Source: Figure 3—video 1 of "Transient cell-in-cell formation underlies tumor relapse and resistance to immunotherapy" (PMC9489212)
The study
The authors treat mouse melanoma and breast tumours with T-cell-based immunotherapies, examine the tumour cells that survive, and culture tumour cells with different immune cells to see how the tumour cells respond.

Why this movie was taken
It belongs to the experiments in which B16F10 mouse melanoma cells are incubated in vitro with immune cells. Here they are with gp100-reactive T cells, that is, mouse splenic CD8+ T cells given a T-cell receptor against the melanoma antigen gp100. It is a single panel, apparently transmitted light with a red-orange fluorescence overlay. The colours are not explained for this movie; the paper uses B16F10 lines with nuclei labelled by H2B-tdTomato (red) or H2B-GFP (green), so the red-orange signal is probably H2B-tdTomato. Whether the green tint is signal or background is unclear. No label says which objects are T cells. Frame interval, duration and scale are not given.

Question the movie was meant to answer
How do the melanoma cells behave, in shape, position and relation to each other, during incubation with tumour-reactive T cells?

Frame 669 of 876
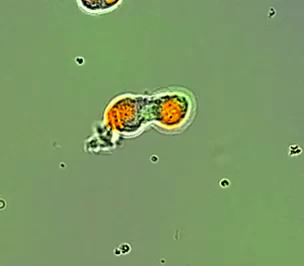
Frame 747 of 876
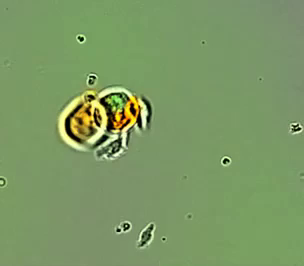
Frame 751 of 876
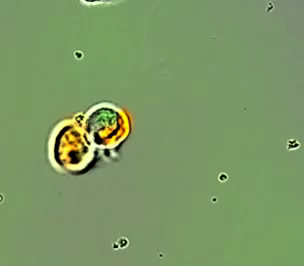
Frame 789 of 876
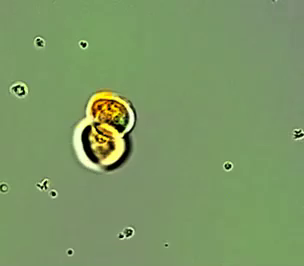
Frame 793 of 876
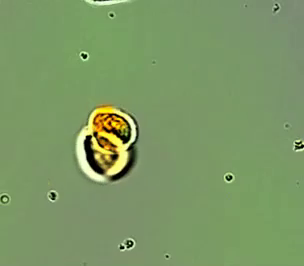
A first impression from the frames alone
A two-label cluster splits into two rounded bodies that each appear to carry both nuclear types. Seen: the dumbbell (669-675) constricts into two smooth round bodies. At 700 and 725 each body holds tdTomato signal plus one H2B-GFP region, joined by a granular bridge. The apparent share is about two tdTomato nuclei and one GFP nucleus per body. Known: cell-in-cell structures are usually described as one inner cell in one outer cell, ending in inner-cell death, release or division. Inference: the two GFP nuclei, side by side for most of the movie, were separated and one was enclosed with each tdTomato group. If so, a mixed unit can multiply as a mixed unit, passing an enclosed cell to each product. Two adhesive clusters sorting by chance would look similar.

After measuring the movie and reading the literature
Mixed tumour-cell cluster pinches into two mixed bodies
In one filmed clump (1 of 1 followed), about six melanoma nuclei that arose by ordinary divisions from one red and one green cell end up in two round bodies that each hold red and green nuclei, but the bodies stay touching and chance alone would often give such a share.

Three tests that the larger claim needs cannot be run here: membrane labels or z-stacks for enclosure, proof of lasting separation, and many units to compare with chance. What follows is one event in one cluster.

The movie begins with one red and one green melanoma cell side by side. The red cell shows a metaphase plate at 159 and two nuclei by 167; the green cell is two cells by 181. The descendants draw into a compact clump by about 500 while T cells crawl over it. Both red cells divide again, at about 527-533 and 557-567; no second green division is seen. That leaves four red and two green nuclei.

The reported event is there. Between 637 and 653 a lobe with one green nucleus pushes out and two red nuclei come to lie beside it; the other green nucleus stays with the remaining reds. The dumbbell narrows at 689-693, and from 697 to 725 there are two smooth bodies with a granular bridge. Each body has a green patch in 7 of 7 frames measured. Green minima in both bodies exceed those of T cells and empty ground, but box medians overlap background, the right patch partly sits in the edge halo, and the patch map failed its positive control at frame 447. Two reds per body is a reading by eye: segmentation merges them.

The larger interpretation is not shown. The green nuclei lie beside the reds, so enclosure is untested. No mitotic figure is visible at the pinch, so the new nuclei came from earlier divisions and not from the split. The bodies stay in contact and overlap again at the end, so no unit has clearly multiplied. A random three-and-three split gives one green each in 60% of cases, or 50% with reds fixed at two and two.

None of the five other movies clearly repeats it. One shows two-lobed mixed shapes after merging, one with a single label shows clusters joining and separating, and a mixed cluster freed of T cells spreads instead of partitioning.

The source paper, the only paper I opened, reports mixed units, dynamic formation and dissemination, and confocal enclosure in other cells; I found no description of this split there. Other papers were seen only as search summaries, so the literature negative is weak. I conclude that this small clump most likely rearranged into two touching sub-clumps; what drove it is untested. Budding of a sheltered architecture remains possible but unlikely.

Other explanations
1. Each body is a true cell-in-cell with an enclosed green cell (about 10%; enclosure untested). For: smooth outlines; confocal enclosure in other cells of the paper. Against: green nuclei lie beside red ones, often near the edge, in one projection; no engulfment step seen.
2. Delayed cytokinesis of a multinucleate cell, from failed cytokinesis or fusion (about 7%). For: dumbbell with bridge; two red nuclei within one outline at 441-497. Against: no mitotic figure at the pinch; labels keep separate patches; the paper reports no colour mixing. Not excluded without membranes.
3. Optical or display artefact, both green nuclei in one body (about 3%). For: wide field, halo overlap of the right patch, compressed video, overlapping box medians. Against: patches on opposite bodies in 7 of 7 measured frames from 697 to 725 and minima beyond T cells and empty ground.

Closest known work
PMC9489212 (opened; the source, and the only paper opened): same system, mixed-label clusters, HT29 cells constantly forming and leaving such structures, later dissemination into single cells. What is left as new: one instance of one mixed cluster becoming two touching mixed bodies.
Search summaries only, not opened: PMC10907354 (entosis review, several inner-cell fates) and PMC10418304 (inner-cell death or survival), one cell inside another rather than a unit splitting; PMC9803321 and PMC10403547 (mechanics of doublets, aggregates and segregation), relevant to the ordinary explanation.
Four keyword searches returned nothing on inheritance of an enclosed cell by both products; two of them returned mostly off-topic papers, so this is weak evidence of absence.

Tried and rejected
Automatic neck width by distance transform: attached T cells entered the mask and values jumped without following the visible waist, so there is no quantitative waist curve. Red-object counts after about 600 merge overlapping nuclei. The first green calibration (frame 447) returned a peak of only 2.0 at known green nuclei and 2.2 in a T cell, so that map failed its positive control at that frame; I therefore used Lab a*, which did detect them (447 minimum -44.0, T cell -20.3), and treat the map as supporting only. Sister identity could not be followed through 583-605.

